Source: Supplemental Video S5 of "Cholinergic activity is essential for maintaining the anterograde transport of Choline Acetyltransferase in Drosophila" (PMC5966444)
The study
The authors follow ChAT, the soluble enzyme that makes acetylcholine, in axons of lateral chordotonal (lch5) sensory neurons in dissected third-instar larvae, and test the roles of the motor Kinesin-2 and of cholinergic activity in its movement.

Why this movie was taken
It is the drug-treated set of a FRAP (photobleaching recovery) series. Wild-type neurons express GFP-ChAT (chaGal4>UAS-GFP-ChAT/+); preparations were in 100 µM hemicholinium (HC3), which blocks choline reuptake, for 20 min in total including dissection and imaging. Four stacked panels show larvae aged 76, 77, 78 and 79 h after egg laying. Pseudocolour shows GFP intensity (bar 0–100, black/blue low, red/white high). White boxes presumably mark the bleached axon segments (about 10 × 2.3 µm, next to the cell body). Protocol: 0.5 s imaging, 1 s bleach, then recovery; 10 frames per second, printed clock 0.0–9.4 s. Scale bar 10 µm. Axon direction is not labelled.

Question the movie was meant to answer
How does GFP-ChAT fluorescence return to the bleached axon segment under HC3, from which side, and does this differ with larval age?

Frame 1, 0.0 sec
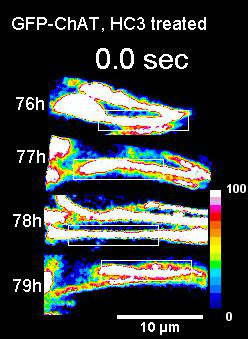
The lch5 chordotonal neurons are cholinergic stretch and vibration sensors, each sending a single axon from its cell body toward the central nervous system. ChAT, the enzyme that joins choline to acetyl-CoA to make acetylcholine, is synthesised in the cell body but needed at distant terminals. As a soluble protein it can diffuse, but earlier work links its entry into axons to Kinesin-2, a plus-end motor that runs outward along axonal microtubules. HC3 blocks choline reuptake, so it should starve acetylcholine synthesis; the experiment asks whether that changes the enzyme's supply. Bleaching is meant to destroy GFP fluorescence for good, although part of the GFP can enter a dark state and switch back on (PMC4169462). Quick return should therefore come mainly, not necessarily wholly, from unbleached GFP-ChAT moving in.

At this moment the neurons are still unbleached. GFP-ChAT fills the axons in all four larvae, including the boxed segments, as a continuous cytoplasmic pool rather than separate packets. Much of it sits at the top of the intensity scale, so finer differences in enzyme level are hidden. The swollen, bright profile adjoining the 76 h segment, and those at the same end of the 77 h panel, are probably cell bodies, which would make that end proximal. Neighbouring axons run close beside several boxes, notably at 76 and 79 h, and could contribute signal there.

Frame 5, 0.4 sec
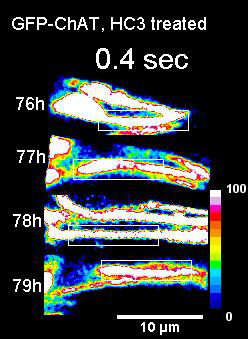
The neurons remain in their pre-bleach steady state, with GFP-ChAT still filling every boxed axon segment and no lasting gain or loss at any of the four ages. The enzyme need not be still. A soluble protein of this size could plausibly diffuse a micron or two in 0.4 s, but in an evenly filled axon molecules leaving any stretch are replaced by identical ones, so neither diffusion nor balanced motor transport shows. That is why the bleach is needed: it marks one population so that exchange becomes visible.

No discrete bright packet travels along an axon, which fits a continuous cytoplasmic pool, although saturation could hide modest clusters. The 77 h axon dims slightly in mid-segment at the last moment, but this is about the size of the frame-to-frame flicker and is not yet evidence of enzyme redistribution. Nothing here yet bears on HC3 or larval age.

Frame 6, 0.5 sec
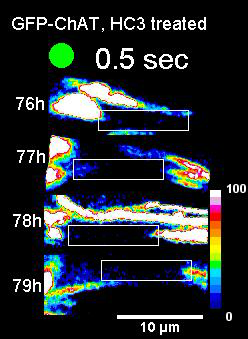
Bleaching has now destroyed the fluorescence of GFP-ChAT in the targeted axon segments at all four ages, leaving them almost dark. The enzyme itself is probably still there, but unseen. The adjoining cell bodies at 76 and 77 h, and a short saturated stretch on the same side at 78 h that may be axon or the edge of a cell body, are largely spared. At 77, 78 and 79 h fluorescent enzyme also persists beyond the far end of the box, so refilling there could come from either side. At 76 h no axon is in view beyond the far end, where the boxed axon meets a neighbour, so a distal supply cannot be judged.

Signal is also lost outside the boxes, in the neighbouring axons at 76 and 79 h and in the flanking axon and nearest distal stretch at 77 h, whereas the neighbour at 78 h stays bright. Stray bleaching light probably explains much of this, along with soluble enzyme diffusing through the beam if the 1 s bleach falls between these frames, unclocked. Weak signal at the cell-body end at 77 h, and bright enzyme in the last micrometre of the far end at 78 and 79 h, could be early entry or incomplete bleaching; one frame cannot tell, nor show any effect of age.

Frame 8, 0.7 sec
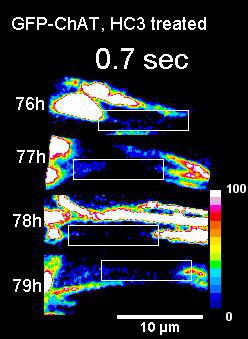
Unbleached GFP-ChAT is probably just starting to re-enter the bleached axons, and the first traces come from both ends. At 77 h, the weak signal at the cell-body end persists and reaches roughly 1 µm further into the segment over 0.2 s, with a fainter trace at the far end. This favours early entry over incomplete bleaching there. At 79 h, enzyme beyond the far end spreads inward, while the cell-body side gains only faint speckle. At 76 h, sparse signal appears beside the cell body, but the neighbouring axon is also brightening along the box edge and could be mistaken for recovery. At 78 h, little has changed.

A dim edge moving this fast outpaces kinesin stepping: purified heterotrimeric kinesin-2 runs at about 0.3 µm/s, and in worm cilia at about 0.5 µm/s (PMC7018031). Dim enzyme crossing the detection threshold could exaggerate the speed. Two-sided entry fits soluble enzyme diffusing down its gradient, and motor-driven flow could still add to it. The signals are near flicker level, so no age difference or HC3 effect can be read yet.

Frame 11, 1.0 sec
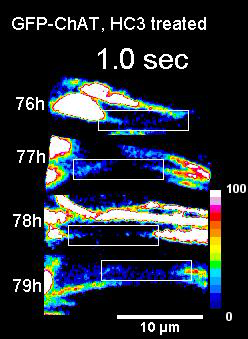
Unbleached GFP-ChAT is now entering the bleached segments from both ends. At 77 h the enzyme next to the cell body both brightens and spreads, its dim front now almost 4 µm inside the segment against about 2 µm just after the bleach, while a weaker front enters from the far end; the middle is still dark. At 78 h the same two-sided pattern is fainter, reduced to sparse signal near each edge. At 76 h a short tongue now reaches in from the cell body, clearer evidence of proximal supply than the neighbouring axon's glow. At 79 h enzyme spreads in from the far end while weak signal rises across most of the segment; residual unbleached or out-of-focus enzyme may contribute there.

Signal that is strongest at the edges and fades inward, with no detached packet moving through, fits diffusion from spared pools. So does a front covering nearly 2 µm in half a second, several times faster than kinesin-2 steps, although a motor-driven bias remains possible. The ages differ in their unbleached reservoirs, so no age effect can be claimed, nor an HC3 effect without untreated axons.

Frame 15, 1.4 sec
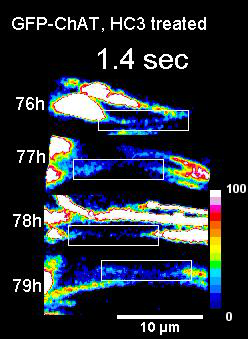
GFP-ChAT keeps re-entering the bleached segments from both ends, and the fill is becoming more continuous. At 77 h both fronts advance, the proximal one to about 4.4 µm and the distal one to about 2.3 µm inside the segment, narrowing the dark middle. The proximal front is slowing, from nearly 2 µm in its first half-second to about 0.6 µm in the last 0.4 s, as a diffusing front should, whereas steady motor transport would keep its pace. At 76 h the short tongue beside the cell body has become a thin strand along much of the axon, developing from dim speckle already present, so it cannot be timed as a moving front. At 78 h the far-end enzyme reaches further in and sparse signal begins to bridge the middle.

At 79 h weak signal strengthens at the cell-body edge, yet the axon stretch between there and the cell body is dimmer. A simple gradient from the cell body would not give that, so out-of-plane or neighbouring enzyme may contribute. No travelling packet appears; diffusion remains the simplest reading, without excluding Kinesin-2 bias.

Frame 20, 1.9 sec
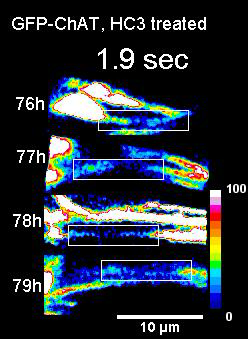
GFP-ChAT keeps refilling the bleached axons, and the gain is now clearest on the cell-body side at 76 and 77 h. At 76 h the strand leaving the cell body strengthens over the first third of the segment. The signal further out lies close to the brightening neighbouring axon, so its source is uncertain. At 78 h a thin, nearly continuous thread of enzyme now spans the middle. Motors stepping at even 1 µm/s would take some 5 s to bring it from either end, and the middle was dark just after the bleach, so diffusion probably contributes.

At 77 h the proximal pool now crests about 2 µm inside the segment, with dimmer axon nearer the cell body, while the far end fills and the middle stays dark. As at 79 h, this is not a simple gradient from the cell body. The crest lies slightly further out than at 1.4 s, but it belongs to a continuous pool and is not a detached packet. A thicker stretch of axon filling up, focus, or outward transport of an accumulation could each explain it.

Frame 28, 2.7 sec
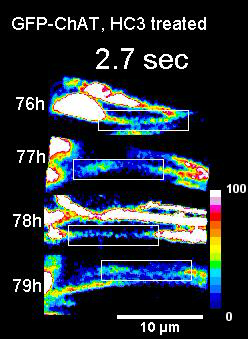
GFP-ChAT is now bridging the middle of the bleached axons, so recovery is shifting from filling at the edges to exchange along the whole segment. At 76 h the strand from the cell body has become continuous and stronger, grading down outward as expected for proximal supply, though the outer part still merges with the brightening neighbour. At 77 h dim enzyme now crosses the dark gap. The crest of the proximal pool has moved steadily outward there, from about 2 to 2.5 µm in 0.8 s. Outward transport could do this, but so could diffusion filling a broader stretch of axon, and this axon was widest 2–4 µm inside the box before the bleach.

About 2 s after bleaching, stepping at 1 µm/s would cover roughly 2 µm, whereas the middle lies 5 µm from either end. Diffusion at several µm²/s, plausible for a soluble protein of about 100 kDa, could reach it without excluding added Kinesin-2 flow.

At 78 h the thread has gained about as much as the axons at 77 and 79 h, most of it near the two ends. At 79 h the cell-body half strengthens clearly, several times more than the far half. All segments remain well below pre-bleach levels, without a clear age trend.

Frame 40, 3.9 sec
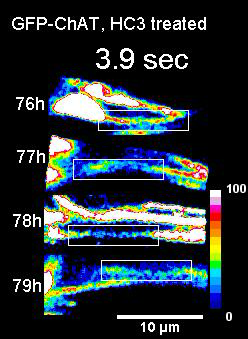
GFP-ChAT keeps accumulating in the bleached axons, with the strongest gain at 76 h. There the strand next to the cell body approaches its neighbour's brightness and a continuous, dimmer band runs outward, as expected if the cell body supplies enzyme. The outer end now converges with the neighbouring axon, so enzyme gain there cannot be assigned to one axon.

At 77 h the proximal pool brightens while its crest shifts outward again, to just over 3 µm inside the segment; far-end enzyme extends inward and the middle fills. Since 1.0 s the crest has moved about 2 µm, near 0.8 µm/s. That is faster than kinesin-2 alone (0.3–0.5 µm/s in other systems, PMC7018031) but not beyond fast motors. The crest has also reached the widest part of this axon, where an evenly diffusing enzyme would end up looking brightest, so the shift does not prove transport. At 78 h gain is mainly near the cell body and fluctuates, and the middle thread stays thin. At 79 h the fill becomes less even, as a pool builds about 1.6 µm inside the cell-body end and gains roughly twice as much as the far half.

By now, about 3.4 s after bleaching, motors at 1 µm/s could cover the first third, so proximal gain alone no longer separates diffusion from Kinesin-2 flow. Recovery does not follow age order.

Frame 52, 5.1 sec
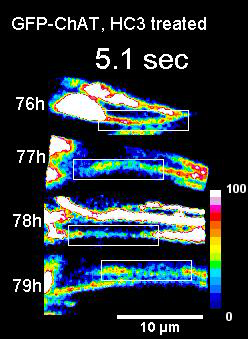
GFP-ChAT is still refilling the bleached axons, only a little more slowly than before, and along their whole length. At 76 h the strand leaving the cell body brightens further and its strong part reaches further out, still grading down outward, as continued supply from the cell body would produce. At 78 h enzyme near the cell body, which earlier fluctuated, now holds a higher level in the first couple of micrometres, and the middle thread is somewhat fuller. At 79 h the cell-body third gains most, while the far end rises no faster than the middle, so the fill is becoming one-sided.

At 77 h the crest that had been moving outward has stopped at about 3.3 µm, in the widest part of the axon, while the middle and far end keep filling. Steady transport at its earlier pace would have carried it about another micrometre. The halt fits diffusion into a broad stretch of axon better than a travelling packet. The flanking axon at 77 h, partly bleached by stray light, has not brightened, so GFP switching itself back on is unlikely to drive the recovery. The stronger proximal gain at 76 and 79 h could reflect Kinesin-2 bias, but axon calibre and unequal reservoirs could also produce it.

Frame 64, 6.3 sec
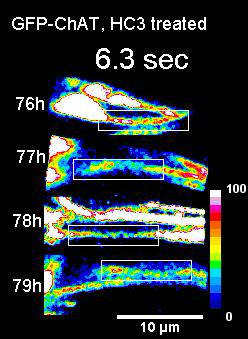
GFP-ChAT is still entering the bleached axons, and 78 h now shows most clearly that it comes from both sides. Enzyme there rises next to the cell body and, less strongly, at the far edge, and the thin middle thread becomes fuller. The cell-body half has so far gained about a third more than the far half, a modest proximal excess that a slow Kinesin-2 flow or unequal ends could give. If the cell-body end is proximal, the far-end supply moves against the direction of Kinesin-2, so it needs diffusion or retrograde transport; diffusion is simpler for a soluble enzyme with no visible packets.

At 76 h the strand beside the cell body grows brighter, reaching saturation in spots, and still grades down outward, so proximal supply dominates what can be assigned to this axon. At 77 h enzyme rises by a similar amount in the inner pool, the middle and the far end, and the pool stays where it is. At 79 h the pool near the cell body and the middle gain, but the far end does not. Nearly 6 s after bleaching, motors at 1 µm/s could also have reached mid-segment, so filling there no longer separates the mechanisms.

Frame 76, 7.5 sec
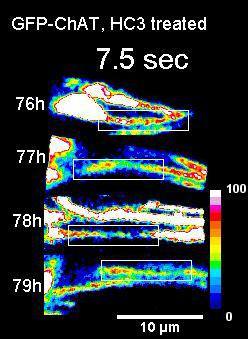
Refilling is slowing at 76 and 79 h but continues at 77 and 78 h. At 77 h GFP-ChAT rises along nearly the whole segment at much the earlier pace, the inner pool and the dimmer middle together, with no separate packet moving through. At 79 h the cell-body half strengthens slightly while the far half hardly gains. At 76 h the first few micrometres change little, close to the top of the intensity scale, and the outer strand fills a little more. At 78 h enzyme over the first few micrometres beside the cell body steps up and holds for most of the interval, while the thread dims near the far edge only at the end. The proximal gain suggests continued supply from that side, by diffusion or Kinesin-2 flow; the distal dimming is too brief to interpret.

The 78 h axon still drops from its saturated far stretch into the bleached segment, though less steeply than just after the bleach as enzyme moves in. Saturation hides the true height of that step, so slow diffusion, a thin axon, or some bound ChAT could each sustain it. At 77 and 79 h, partly bleached distal axon may also limit supply. Untreated axons are needed to link any of this to HC3.

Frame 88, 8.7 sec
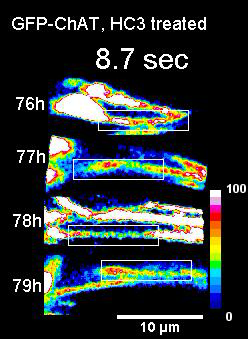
GFP-ChAT exchange is slow but has not stopped. At 78 h enzyme still rises along most of the axon: the thread through the middle is more continuous, the gain beside the cell body since 7.5 s has held, and the brief dimming near the far edge has reversed, so that dip was a fluctuation. At 76 h the first few micrometres beside the cell body brighten further and a short stretch touches saturation, so later gain there will be hidden, while the outer part mainly flickers. At 79 h the gain is small and spread over the cell-body half and the middle.

At 77 h the middle remains dimmer than the inner pool and far end, and all three rise slightly. The inner pools at 77 and 79 h have kept their positions since about 4 s. A coherent packet moving at even 0.5 µm/s would have gone more than 2 µm further in that time, so local axon thickness, focus or retained enzyme explains their position better. A steady, unresolved Kinesin-2 flow remains possible. Recovery is still incomplete and follows no clear age order.

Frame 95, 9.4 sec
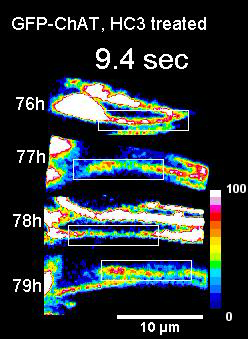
GFP-ChAT shows little further net recovery in the last 0.7 s, less than frame-to-frame flicker can separate, although the recording is too short to tell a plateau from continued slow filling. At 76 h enzyme is spread more evenly along the strand from the cell body, whose saturated stretch flickers between a continuous line and spots. The inner pools at 77 and 79 h waver in place, and the 78 h thread remains thin between its brighter ends.

Over the whole movie, enzyme returned from both sides at 77 and 78 h, and the cell-body half gained most relative to the far half at 79 h, where the source is least certain. At 76 h supply from the cell body is clear, but saturation and a neighbour hide the rest. Decelerating early fronts fit diffusion. The crest at 77 h moved outward only until about 4 s and then stayed in the broad part of the axon, so axon calibre, focus or retained enzyme is likelier than a travelling packet. A continuous Kinesin-2 contribution would be invisible here. The ages differ without a clear order, with one axon each and unequal reservoirs, and any HC3 effect needs untreated axons.

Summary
Lch5 neurons make ChAT in the cell body and supply it along the axon, where it exists as a soluble pool that can diffuse; earlier work links its axonal entry to Kinesin-2. Before bleaching (0.0–0.4 s), GFP-ChAT filled all four axons. By 0.5 s the segments were nearly dark, while reservoirs on the cell-body side and some distal axon remained fluorescent. Unbleached enzyme then re-entered: faint edge signal at 0.7 s, two-sided entry by 1.0 s, and dim enzyme across most of the middle by 2.7 s. At 77 h the proximal front advanced nearly 2 µm in the first half-second and then slowed, as diffusion predicts. The crest of that pool moved from about 1 to 3.3 µm by 4 s and then stopped in the widest part of the axon. Gains slowed gradually but continued to at least 8.7 s at 78 h, and recovery was incomplete. No detached packet advanced. The flanking axon at 77 h, partly bleached, did not recover, so GFP switching back on is unlikely to be the main source. Continuous Kinesin-2 flow could be present but unseen.

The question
Partly answered. Under HC3, GFP-ChAT returned within seconds (half-times of roughly 3–5 s at 77–79 h) and incompletely. Both ends supplied enzyme at 77 h, about equally, and at 78 h, with a modest excess on the cell-body side. At 76 h supply from the cell-body side is clear (1.4–6.3 s), but the outer end merges with a neighbour and no distal axon is in view. At 79 h enzyme enters from the far end early (0.7–1.0 s), but the cell-body half later gains nearly twice as much as the far half, from an uncertain source. The larvae differ, but not in age order, with one segment each, unequal reservoirs, and saturation before the bleach, so an age effect is not shown. In the authors' untreated companion set (Video S2), the cell-body half also gains more at 78 and 79 h. The excess is much larger than here at 78 h but no larger at 79 h. The authors describe HC3 as removing the anterograde flow at both ages; these single axons agree in part at 78 h but do not by themselves show it at 79 h.

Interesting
First, the 77 h pool settles where the axon was widest before bleaching (compare 0.0 with 6.3 and 9.4 s), which could reflect axon calibre. The 79 h pool settles about 1.7 µm inside the segment although that axon was broad and saturated along most of the box, so calibre explains it less well; local supply or ChAT binding could. I am fairly confident of the positions, unsure of the cause. Co-expressing a soluble red fluorescent protein and comparing the ratio would separate them.

Second, the enzyme step at the far edge of the 78 h segment softens but remains at 9.4 s. Simple diffusion from the two edges matches the filling of this segment best at about 1.5 µm²/s, and adding a slow outward flow fits about as well, so slow mobility may be enough without bound ChAT. Confidence is low because saturation hides the true gradient. Unsaturated, longer FRAP against free GFP would test mobility.

Third, at 79 h the recovering pool stays brighter than the axon toward the cell body, while a thin strand from that side meets the segment. Another axon or focal plane may supply it. This is a guess; three-dimensional imaging of singly labelled neurons, with separate bleaching of each path, would trace the source.

